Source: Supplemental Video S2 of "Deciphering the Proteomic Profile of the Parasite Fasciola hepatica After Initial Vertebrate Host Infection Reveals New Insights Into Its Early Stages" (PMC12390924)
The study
The authors infect C57BL/6 mice by mouth with 200 metacercariae (infective cysts) of the liver fluke Fasciola hepatica, recover juvenile worms from the peritoneal cavity at 24 h and from the liver at 8 days after infection, and compare their proteins with those of juveniles kept 3 h in vitro.

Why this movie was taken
It is one of two videos made to check the condition of the collected parasites before protein extraction. The caption gives only the video number. From the order of the videos and the large dark red mass in view, it is probably a worm recovered from liver tissue at 8 days, but this is not stated. Worms were collected under a stereomicroscope, livers being dissected with tweezers. It appears to be a single colour view through the microscope, with no fluorescent marker, clock or scale bar; objects in view are not labelled. Frame interval is not given.

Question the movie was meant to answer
Does the recovered parasite show motility, used here as the sign of viability?

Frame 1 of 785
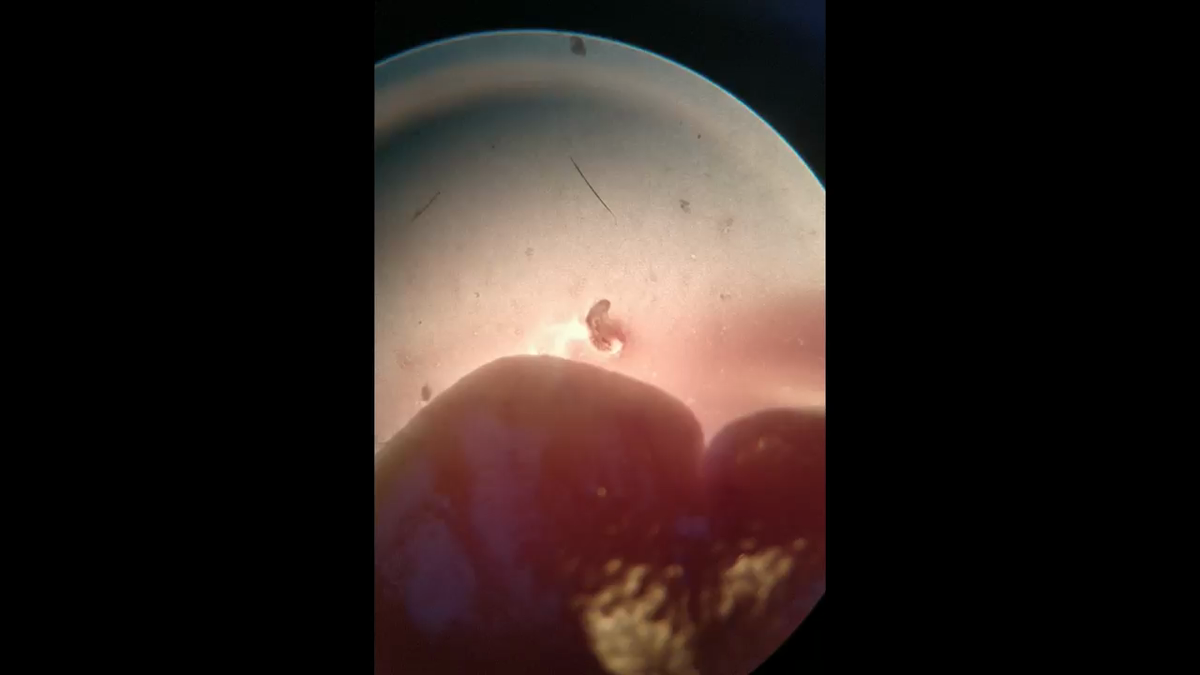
The small curved body lying free in the fluid, just off the edge of the large dark red tissue, is probably the juvenile *Fasciola hepatica*, and the tissue is probably mouse liver, its lobes dense enough to block most of the transmitted light. If so, this worm has already excysted in the gut, crossed the intestinal wall and peritoneal cavity, and entered the liver. From other work, juveniles move through tissue by attaching and releasing the oral and ventral suckers in turn (PMC11938319) and by working circular, longitudinal and diagonal muscle layers against a soft, deformable body, while secreted cathepsin proteases help break down host tissue, which they eat along with blood. A syncytial tegument covers the worm and faces host immunity.

The film asks whether that neuromuscular system still works after dissection, so that the proteins extracted come from living parasites. In this frame the worm is bent into a hook, with one narrow, rounded end projecting from a broader body. Short dark ribs along the outer edge of the broad part look like side branches of the gut caeca, probably filled with ingested host material. A faint ring where the narrow end joins the broad part could be the ventral sucker. The bend fits muscle contracted more on one side, yet a limp or fixed worm could lie the same way, so viability remains open until the body changes shape.

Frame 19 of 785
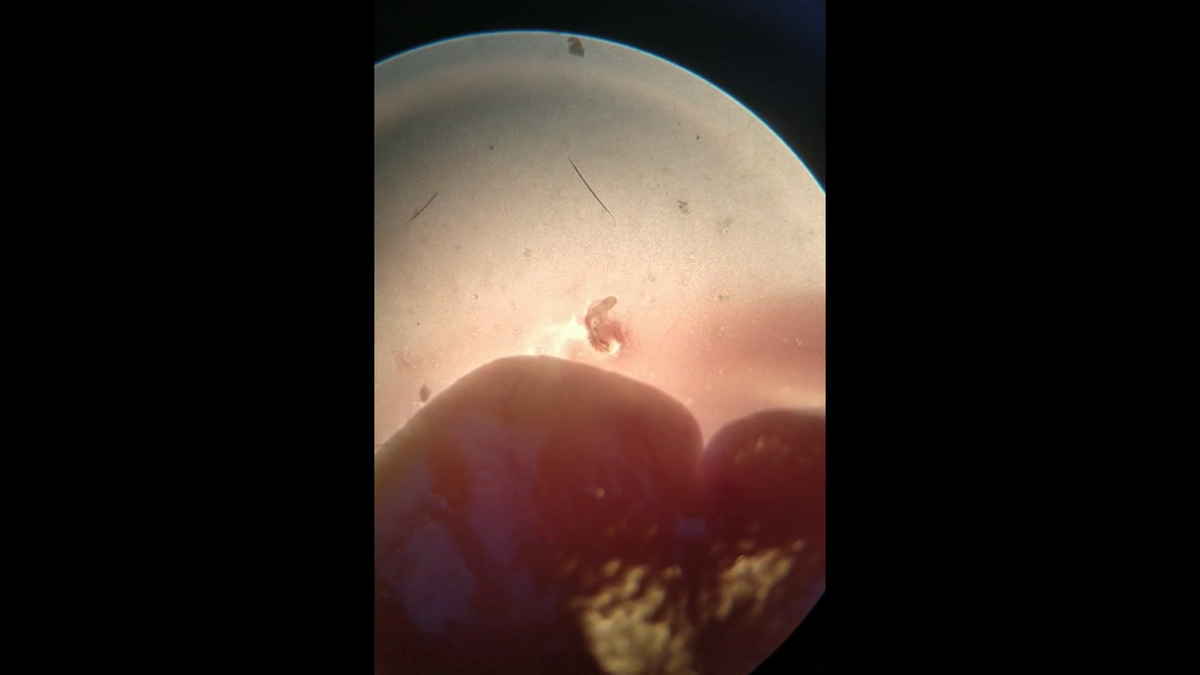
The worm is moving under its own power: its narrow free end reaches outward and swings toward the inner side of the hook, while the broad part of the body stays in place beside the tissue. The shift is small and gradual, but the tip moves against the slight drift of nearby debris, so flow or a nudge of the dish is an unlikely cause. This is the first evidence against the limp or fixed worm left open earlier, and it suggests that nerve and muscle still work after dissection.

Probably, circular muscle squeezes the free end and lengthens it, while longitudinal fibres shorten along the inner side and bend it. As the view sharpens, the faint ring at the base of the free end becomes a pale disc with a small dark centre, which strengthens the case for the ventral sucker. In flukes that sucker lies behind the oral end, so the probing end is probably the head, and the ribbed broad end the rear. In other work the head region of juveniles can move independently of the hind part (PMC11938319). The worm has not crawled. Its paler look follows a change in exposure and focus, so it does not show gut emptying.

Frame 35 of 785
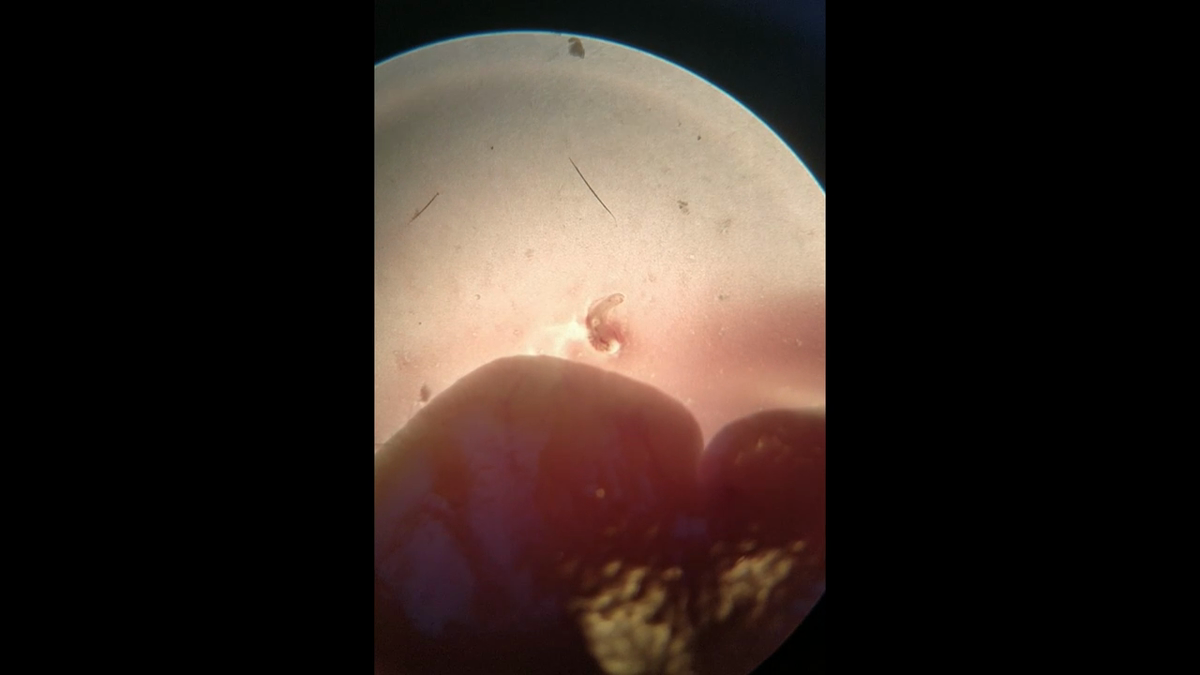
The worm keeps extending its free end, now more by lengthening than by swinging. The tip reaches further out over the inner side of the hook, advancing steadily and then slowing, and the region behind it becomes a longer, smoother, slimmer arm. The broad part stays where it was and nearby debris barely shifts, so the worm is changing shape, not being carried along.

This supports the circular-muscle squeeze suggested earlier. A fluke has no fluid-filled coelom, so its parenchyma and gut contents probably act as the near-constant volume that muscle pushes against, making a narrowed segment longer. The stretched arm also looks paler, as a thinner body would, although gut contents may have moved too. The ringed disc at the arm's base, probably the ventral sucker, keeps its place while everything in front of it advances. That would fit a sucker holding the body still, but the same view would come from a hind part resting by weight and friction, because no grip can be seen. A small pale area now forms at the very tip, perhaps the oral sucker. So far this is one slow extension, with no retraction and no crawling, but it strengthens the case for working muscle.

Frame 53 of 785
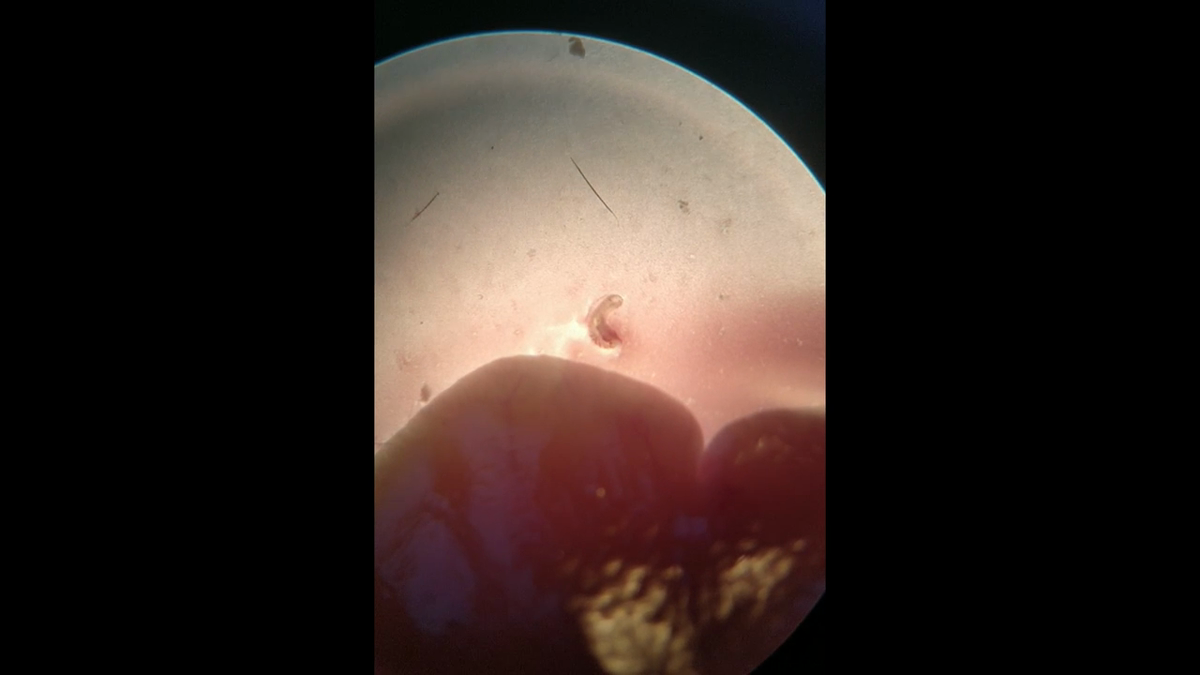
The worm has stopped extending and begins to pull its free end back slightly. The arm becomes shorter and thicker, and its tip rounds into a blunt knob that bends further over the inner side of the hook. The tip withdraws by only about a tenth of the body's length, but nearby debris shifts slightly the opposite way, so drift does not explain it.

This is the first hint of the retraction missing until now. Longitudinal muscle is probably shortening the segment as circular muscle relaxes, and because tissue volume stays nearly constant, the shorter arm widens. Switching between these opposing layers would be better evidence of nerve control than one slow stretch, although passive recoil could contribute.

The hind part changes as well. Its inner half, until now a loose reddish sheet, gathers into a sharp dark wedge with a pointed end, and the ringed disc narrows to an ellipse. Both suggest that the flat body is rolling about its long axis, bringing one half more edge-on. A pale spot in the knob, where an oral sucker would lie, fits the view that this end is the head. The worm has not crawled.

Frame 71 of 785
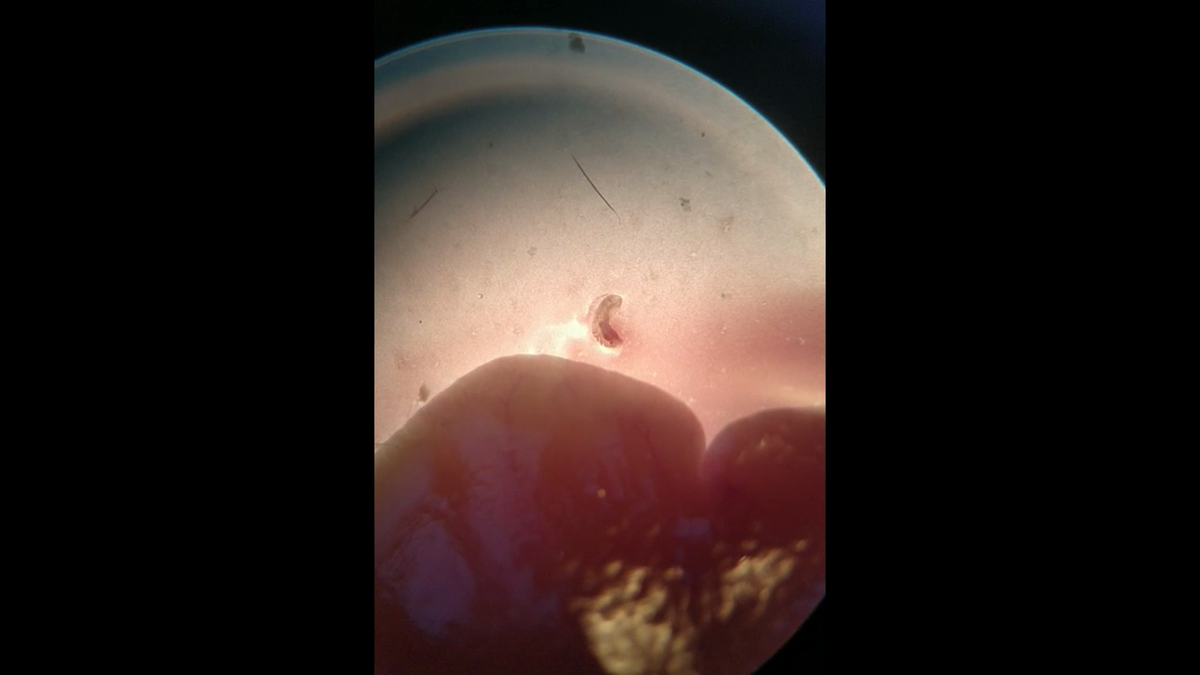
The worm continues the shortening that began in the last interval, and the contraction now involves most of the body. The slim arm and rounded knob gradually thicken and merge with the hind part, turning the hook into a compact crescent with a blunt tip. The tip barely changes position, so most of the change is in width and curvature, without crawling. The outer margin draws inward, leaving a thin line in the fluid where it had been.

Longitudinal muscle is probably shortening the forward half while circular muscle gives way, letting nearly incompressible tissue bulge sideways. Progressive thickening across the arm makes the passive recoil raised earlier less likely as the whole explanation.

The dark wedge along the inner side sharpens and deepens, while the ribs stay visible along the outer margin and the ringed disc fades from view. That fits the body rolling further, so that one half is seen face-on and the other steeply tilted and therefore darker; gut contents bunched in that half could add to it, and the dimmer lighting exaggerates it. The line left behind may be mucus, shed surface coat or the edge of a fluid film.

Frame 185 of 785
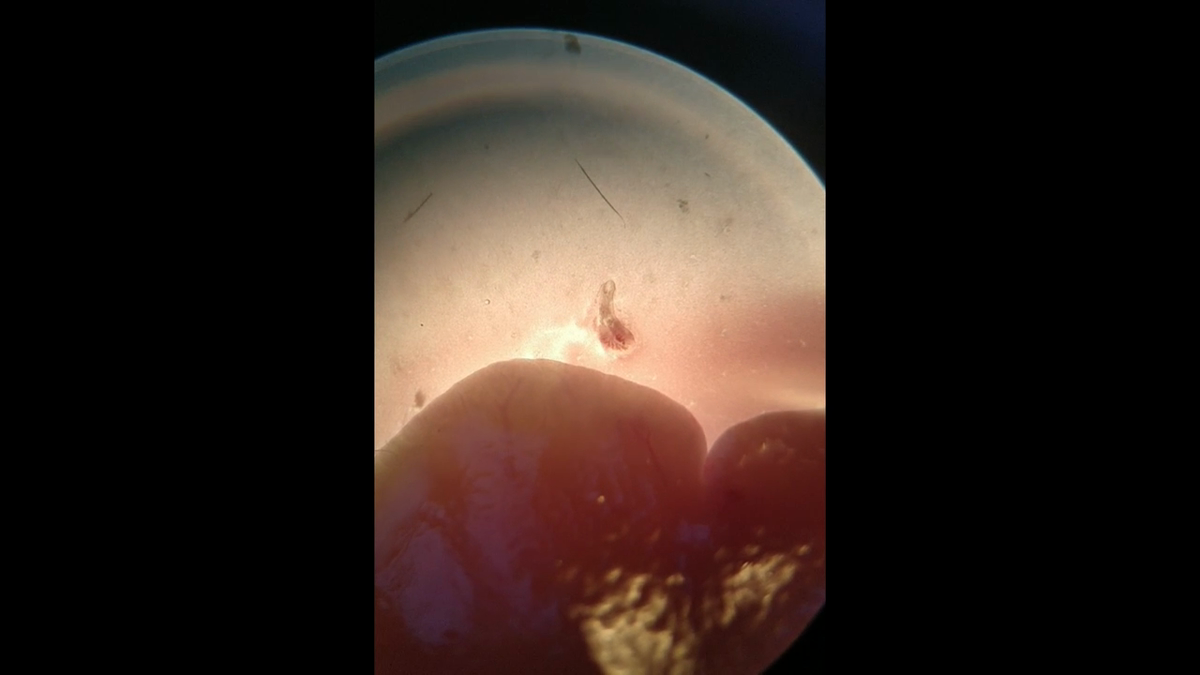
The worm finishes its contraction and then extends again, completing a cycle of shortening and lengthening. It first opens from a crescent into a broad, pointed leaf. A blunt tip then emerges and stretches steadily into a slim, pale arm, reaching beyond its contracted position while the hind part swells into a bulb and stays close to where it was. The arm also changes its lean as it grows, while nearby debris moves little.

A second extension, after the whole body had shortened, is hard to explain by recoil and points to neuromuscular control. Circular muscle is probably squeezing the front while relaxed longitudinal fibres let it lengthen, and uneven longitudinal tension steers it. The same end probes both times.

With the leaf lying open, one half shows a comb of fine dark ribs running from a pale midline to the margin. This is the layout of gut caeca with side branches, and it is hard to produce with tegument creases. In culture, worms up to a week old still have simple caeca (PMC5021332), while feeding on host cells goes with branching (PMC11938319), so the pattern fits a worm that has been feeding. As the arm forms, the dark material, first spread along one half, gathers into a radiating fan in the bulb. Gut contents pushed backward would do this, though thickening and rolling of the bulb could too. The worm probes without crawling away.

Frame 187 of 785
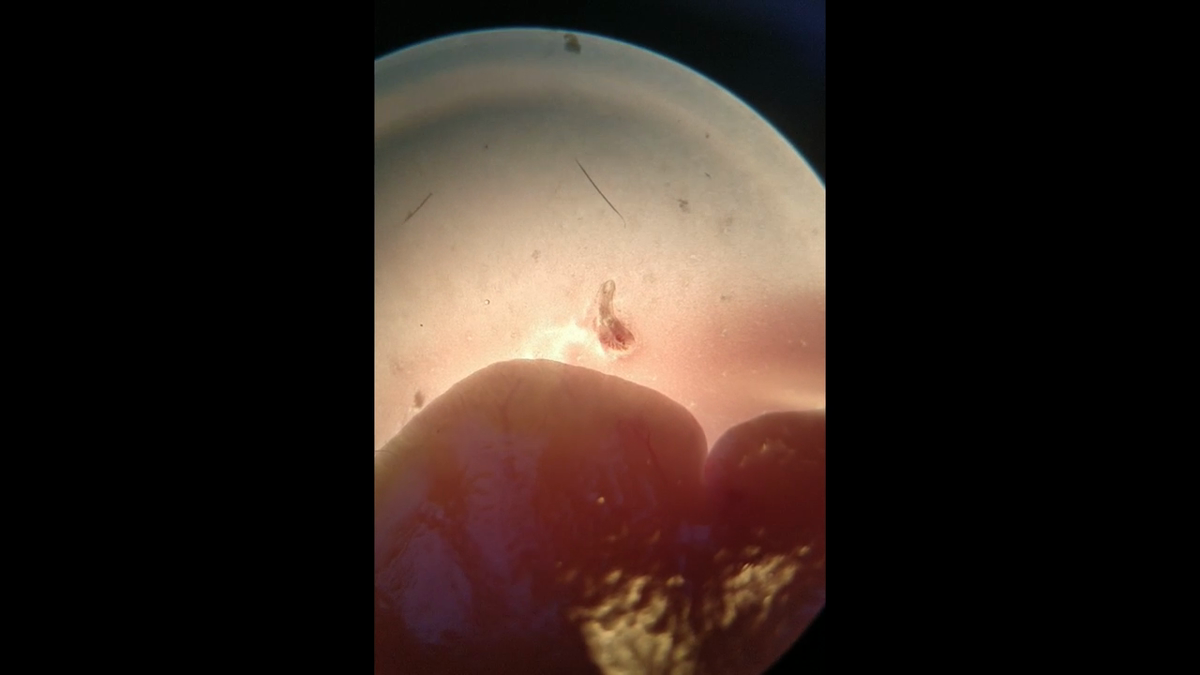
The worm holds its extended posture, with no visible change over these two frames: the slim arm keeps its length and lean, and the dark material stays in the hind bulb. Only the lighting and the apparent sharpness shift. Its muscle acts on a slower scale than this, in line with the gradual stretching and shortening seen so far, so such a brief stillness says nothing against viability. Circular muscle is probably still holding the arm narrow, but a pause between movements would look the same.

The faint rounded outline at the tip is still there as the lighting changes, which makes it a little more likely to be real anatomy, perhaps the rim of the oral sucker. The edge of a blunt, translucent tip could give the same outline, so the head remains a probable identification.

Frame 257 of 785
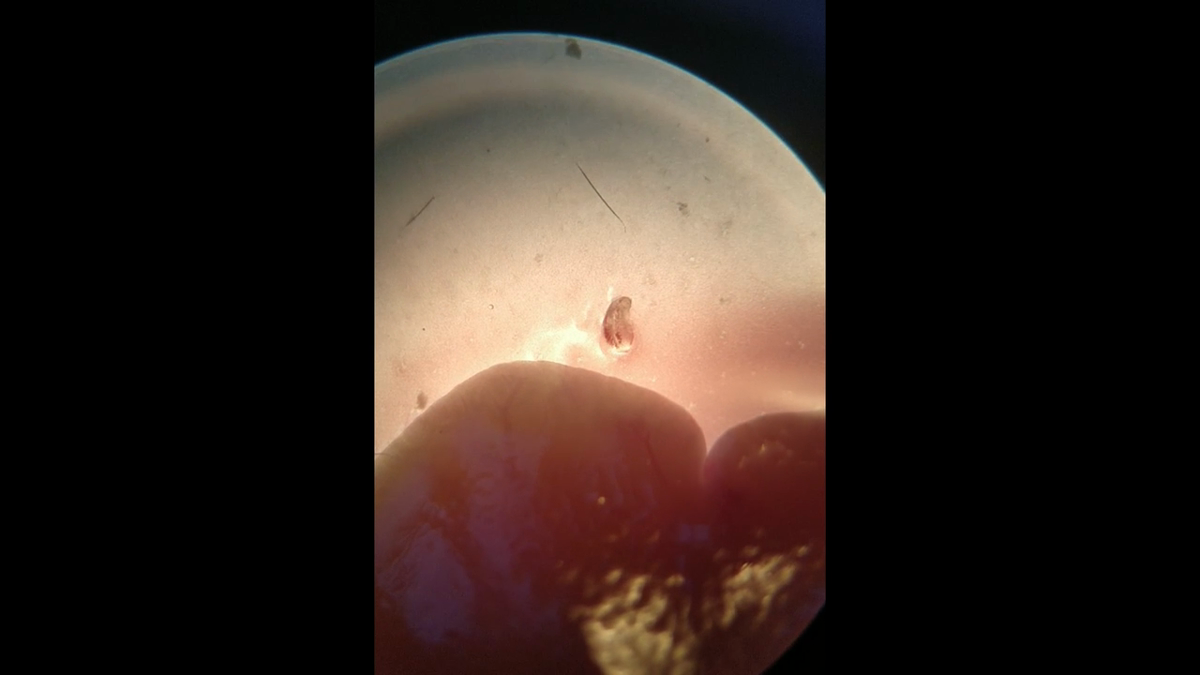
The worm contracts a second time, repeating the stroke that followed its first reach. The slim arm first shortens slightly with its lean kept and its tip curling into a knob, then thickens quickly and sinks into the hind part until the body is a compact oval. After that the length changes little and the front bends, its blunt tip now turned to the side opposite its earlier lean. Debris shifts only slightly.

Both ends take part. While the arm shortens, the hind margin also draws forward and turns oblique, leaving an oval outline where it had rested, then broadens again as the body becomes an oval. Longitudinal muscle is probably shortening the whole body, then pulling harder on one side to turn the tip. Shortening followed by bending suggests that the muscle on each side is controlled separately, and the repeated cycle strengthens the case for viability, though a slight roll could contribute to the apparent turn.

The front darkens as it thickens, so its earlier paleness was probably due at least partly to thinness, but gut contents may also have moved. The branched dark pattern spreads over both sides of a pale midline in the oval, as paired caeca would. A short pale streak appears where the tip had been and stays there after the tip leaves, so it is probably a trace in the fluid or on the dish and not part of the worm. The worm still has not crawled.

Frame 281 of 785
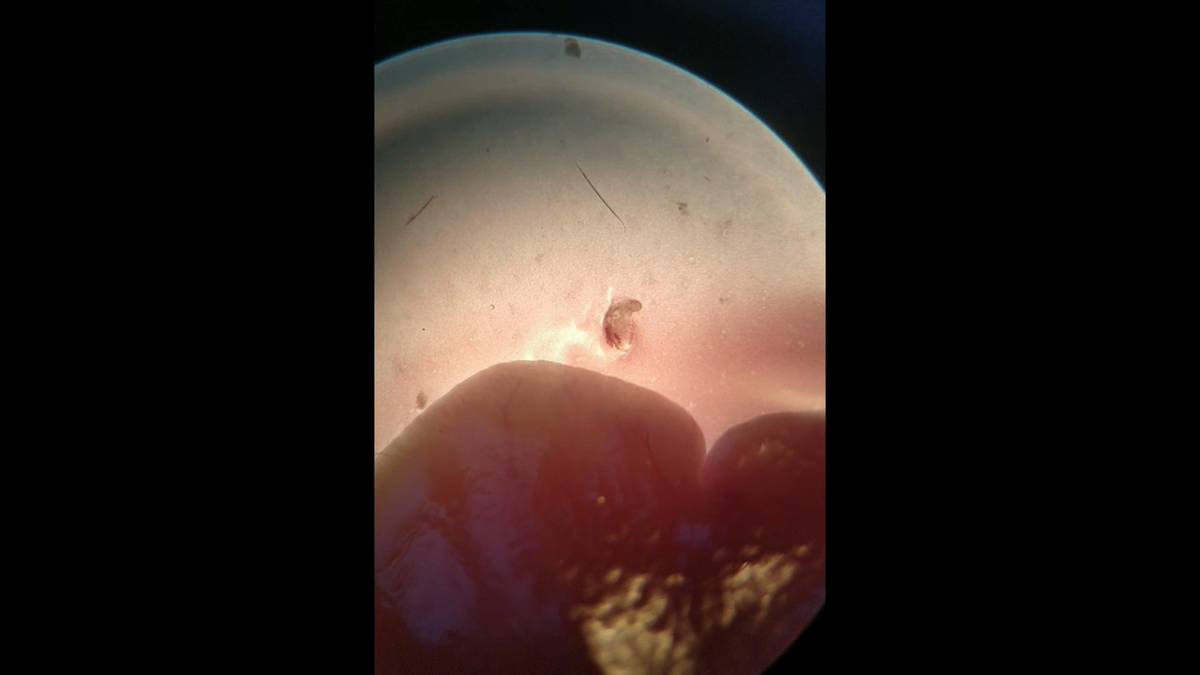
The worm carries the bend it had just begun further, turning from a compact oval back into a hook. Its blunt front end swings steadily to the same side and pushes out as a short, narrower lobe, while a notch deepens behind it on the inner side. The hind end stays put and nearby debris is almost motionless, so the worm itself is doing the work.

Longitudinal muscle on the inner side is probably shortening while the outer side yields. Because the tip also moves outward, circular muscle is probably starting to squeeze the front, so bending and the start of a new extension may overlap. The growing lobe and notch make the slight roll suggested earlier less likely as the full explanation.

The dark reddish material now lies mostly along the outer side of the hind part, with a second, shorter branched streak near the midline and a paler middle between it and the inner edge. Gut contents may have shifted with the bend, but tilting of the body, tissue thickness and dimmer lighting could produce the same pattern. The ringed disc comes back into view just behind the lobe, again where a ventral sucker would lie, so its earlier disappearance was probably a matter of viewing angle. The worm still probes without crawling.

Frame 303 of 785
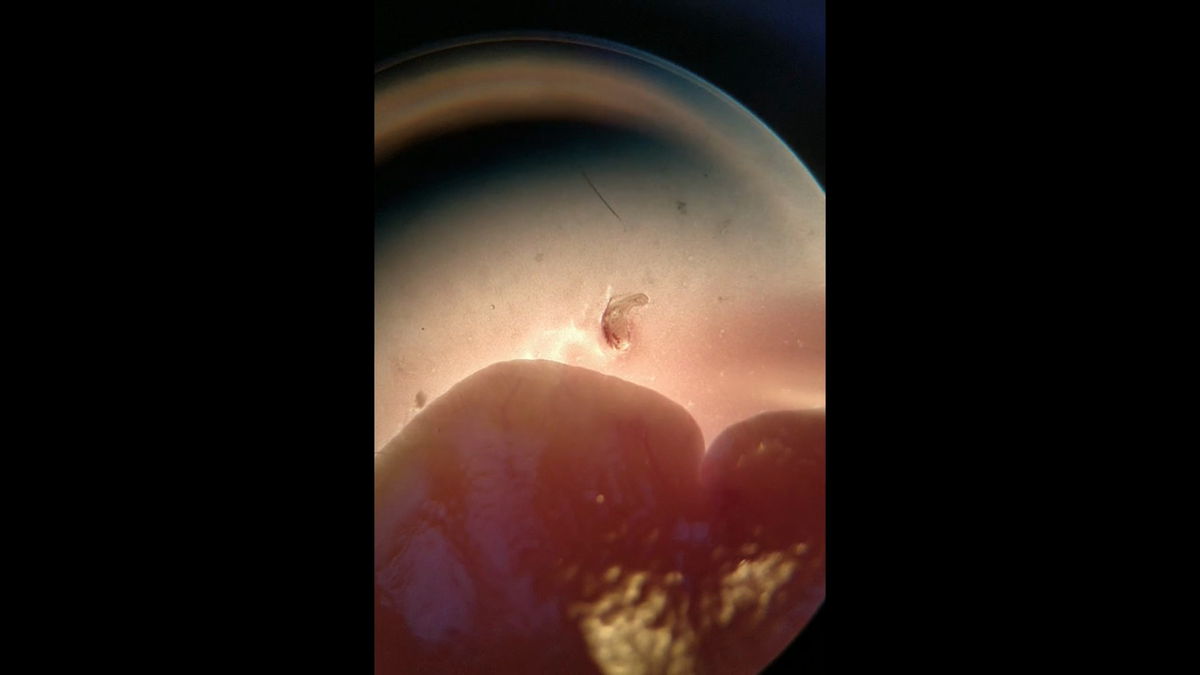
The worm reaches out for a third time, confirming the overlap of bending and extension suspected in the last note. Its short front lobe lengthens steadily into a slimmer, curved arm that keeps pointing to the side it has just turned toward, away from the lean of the second reach. The hind end stays nearly in place and nearby debris hardly moves, so the worm is again reshaping itself around a stationary rear without crawling.

Circular muscle is probably narrowing the front while shortened longitudinal fibres on the inner side hold the curve. Repeating the reach in a new direction looks like exploratory probing under nerve control, which strengthens the case for viability.

The arm turns paler again as it lengthens, although the surrounding light is not brightening, which favours real thinning. Dark branched streaks stay in the hind part, in keeping with filled caeca kept out of the narrowed front. The ringed disc at the arm's base is now at its clearest, a pale rim around a dark centre, and it stays put while the tip advances, as in the first reach. That is what an anchoring ventral sucker would do, but holding is not shown, because the whole hind part is equally still. A thin strand draws out from the outer margin toward the pale streak, perhaps mucus or a surface film clinging to the worm.

